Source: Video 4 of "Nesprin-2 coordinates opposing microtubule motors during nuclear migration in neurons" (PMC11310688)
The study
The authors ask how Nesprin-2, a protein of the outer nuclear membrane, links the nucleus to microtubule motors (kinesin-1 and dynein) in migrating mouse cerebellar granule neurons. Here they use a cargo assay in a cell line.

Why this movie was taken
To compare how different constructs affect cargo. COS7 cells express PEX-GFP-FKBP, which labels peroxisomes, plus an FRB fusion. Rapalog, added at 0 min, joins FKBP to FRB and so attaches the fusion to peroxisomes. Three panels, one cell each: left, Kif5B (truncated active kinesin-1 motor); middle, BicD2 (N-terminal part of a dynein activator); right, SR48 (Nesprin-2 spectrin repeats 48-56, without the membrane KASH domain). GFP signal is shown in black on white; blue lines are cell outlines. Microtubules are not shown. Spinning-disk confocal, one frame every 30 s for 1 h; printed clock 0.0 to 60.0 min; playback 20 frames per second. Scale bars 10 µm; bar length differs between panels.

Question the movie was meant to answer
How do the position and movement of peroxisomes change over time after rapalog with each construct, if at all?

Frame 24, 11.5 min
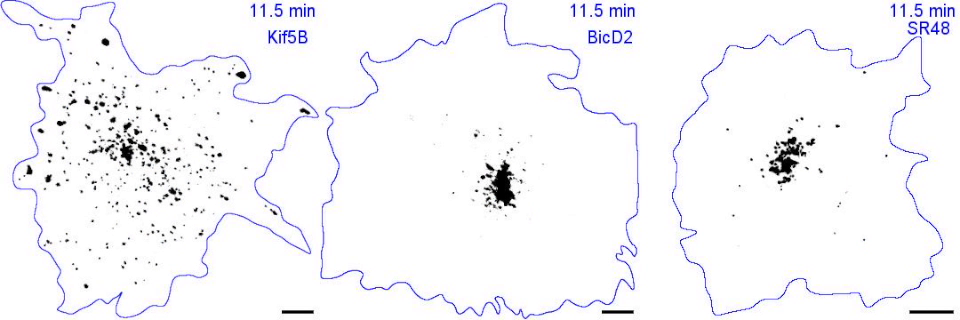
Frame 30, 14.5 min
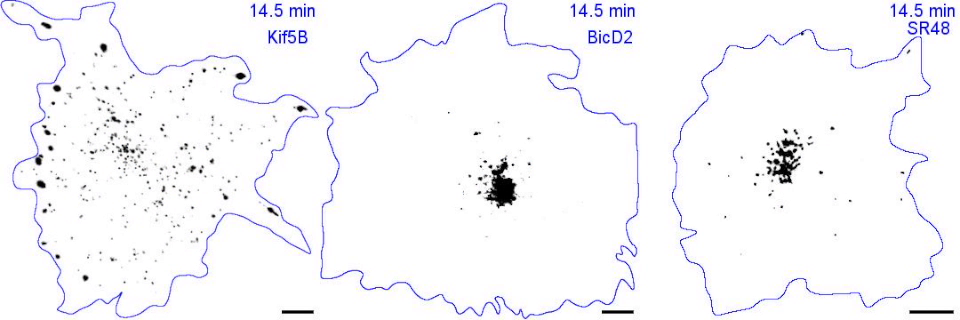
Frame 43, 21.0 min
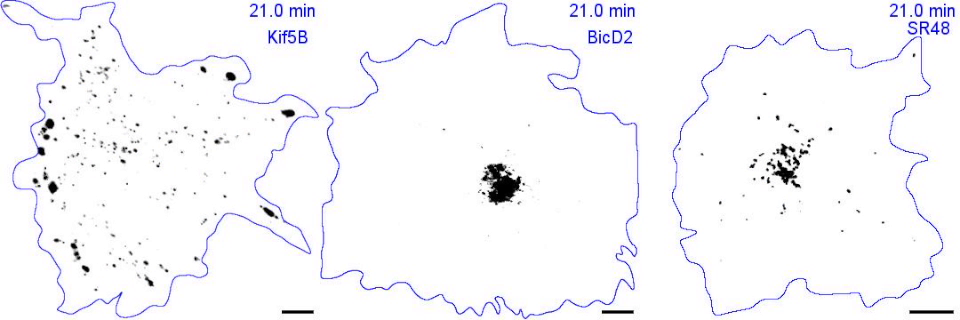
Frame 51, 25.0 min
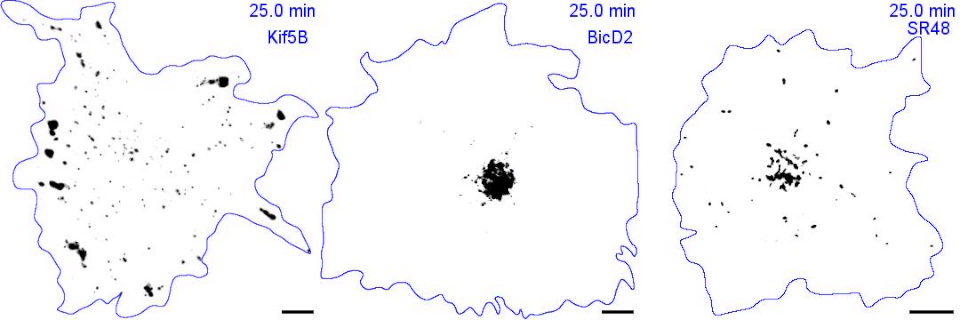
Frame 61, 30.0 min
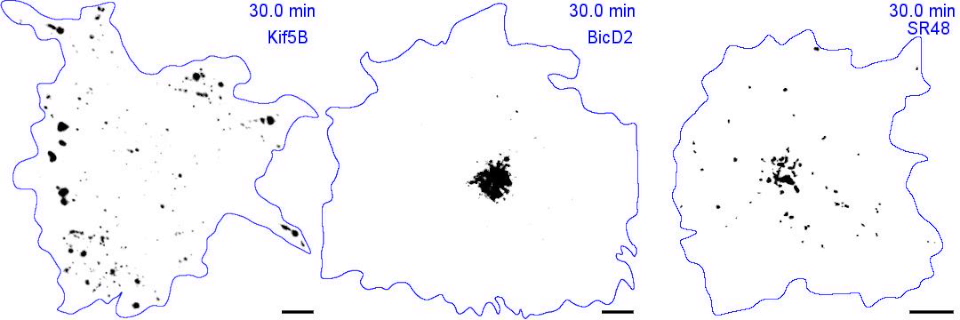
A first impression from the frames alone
Kinesin-held clumps retreat inward from opposite sides of the cell. Kif5B should keep cargo at plus ends, yet clumps first seen against the left and right margins end clearly inside the outline. By eye they retreat roughly 10-20 µm, if the clumps keep their identity. The notes treat the left-flank creep mostly as one clump, but the right-hand clumps retreat too, beginning before 30 min. Opposite directions of retreat exclude simple sideways drift. The whole cell may be retracting behind a fixed outline, the plus-end zone may be shrinking, or microtubules carrying many active motors may be sliding or buckling inward. The bottom margin keeps its cargo, so the contraction is not uniform.

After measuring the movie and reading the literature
Cargo follows a shrinking cell edge
In one cell, cargo clumps driven by kinesin seem to pull back from the border, but the movie shows a fixed outline while the paper's figure shows that the real border moved inward too.

Limits first. The decisive test, clump-to-edge distance in every frame, cannot be run: the movie has no live edge marker, and faint haze did not give one. The edge is known only from contours the authors drew at 0, 30 and 60 min, read here by eye. Everything concerns one cell.

What is seen. In the Kif5B cell, peroxisomes reach the margin by about 12-20 min and gather into clumps. Of seven clumps followed, six then move inward relative to the drawn outline and one, in the lower-right arm, does not. The best case is a bean-shaped clump on the left, followed without a gap from frame 40 to 121. It travels about 15 µm, and its distance to the outline grows from 1 to 16 µm. A right-arm clump ends about 24 µm inward, but it partly disperses, so its identity is uncertain. Drift is excluded: left and right go opposite ways, and bottom and lower-right cargo first go outward. The first reader's observation stands, less the lower-right extension.

Why it looks strange. The blue outline never changes. Figure 4A shows the same cell with a redrawn contour at each time, taken from co-expressed mCherry-tubulin. Beside the left bean, the redrawn edge moves in by about 9 µm from 30 to 60 min while the bean moves about 11 µm. The bean lies about 2 µm inside that edge at 30 min and 3-4 µm at 60 min, not 16 µm. So most of the apparent detachment on the left is edge retraction behind a static outline, which is the refutation the first reader named, nearly but not exactly met.

What goes against this. The bean's gap does widen slightly. On the right, a thin spike persists with its tip about 11 µm, then 18 µm, beyond the clump, though the nearest edge is 3-5 µm away. Figure 4B's main peak shifts from about 94% to 90% of the centre-to-edge distance, with inward shoulders at 45 and 60 min. Some true withdrawal, perhaps as microtubules leave a tapering protrusion, is possible; microtubules are not shown, so this is untested.

Cause of retraction: untested. Contours of the BicD2 and SR48 cells also change (one each), and both V7 cells reshape, so nothing points to kinesin. No second COS7 Kif5B movie exists. The Methods exclude edge peroxisomes for non-specific movement.

Verdict. The motion is real; its apparent meaning is mostly produced by the fixed outline. The paper's own Figure 4A shows the moving edge, though the text read does not discuss it. Low interest.

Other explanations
(1) Plus-end zone or microtubules withdraw inside a stationary edge. For: right spike empties, Fig. 4B shift and shoulders. Against: the left edge itself moved about 9 µm from 30 to 60 min with the clump. About 8% as main cause overall, about 30% as a contributor on the right; untested without microtubules.
(2) Motor-laden clumps slide or buckle microtubules inward. No direct evidence; not needed once the edge moves. About 3%, untested.
(3) Kinesin cargo CAUSES edge retraction. For: timing after cargo arrival. Against: BicD2 and SR48 contours also change in Fig. 4A (1 cell each), and 2 of 2 V7 cells reshape. About 5%, untested.
(4) Stage drift or rotation: excluded by opposite directions and outward motion at bottom and lower right.
(5) Wrong linking: excluded for the left bean (no missed frame), possible for the right-arm clump (28 missed frames).
(6) Dispersal and re-collection: seen in several clumps, does not explain the bean's continuous path.

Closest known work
Nearest: PMC11310688 (source, opened): same cell; Fig. 4A draws the retracted edge; the text read does not comment. Left as new: only the frame-by-frame clump path and the spike that keeps its tip while cargo withdraws.
PMC7710357 (opened by keyword): same type of rapalog-PEX3 assay with KIF5B(1-807) in MRC5 cells; speeds measured; passages found do not describe clump retreat or cell retraction.
PMC13703789 (opened by keyword): pushing lysosomes outward with KIF1A makes HeLa cells rounder and less protrusive; relevant to rival 3, different cargo, motor and readout.
Kapitein 2010, cited as the assay's origin, was not found in the searches and not read.

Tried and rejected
Live edge from faint GFP haze: failed, signal near compression noise; it has no positive control, so it counts neither way. Automatic linking of right-hand clumps through dispersal: too many gaps. Computed overlay of the figure contour: figure not accessible to scripts, so read by eye from enlarged views. V7 fixed-threshold area: affected by brightness and neighbouring cells, used only to show that edges move. Six literature searches found no closer match.

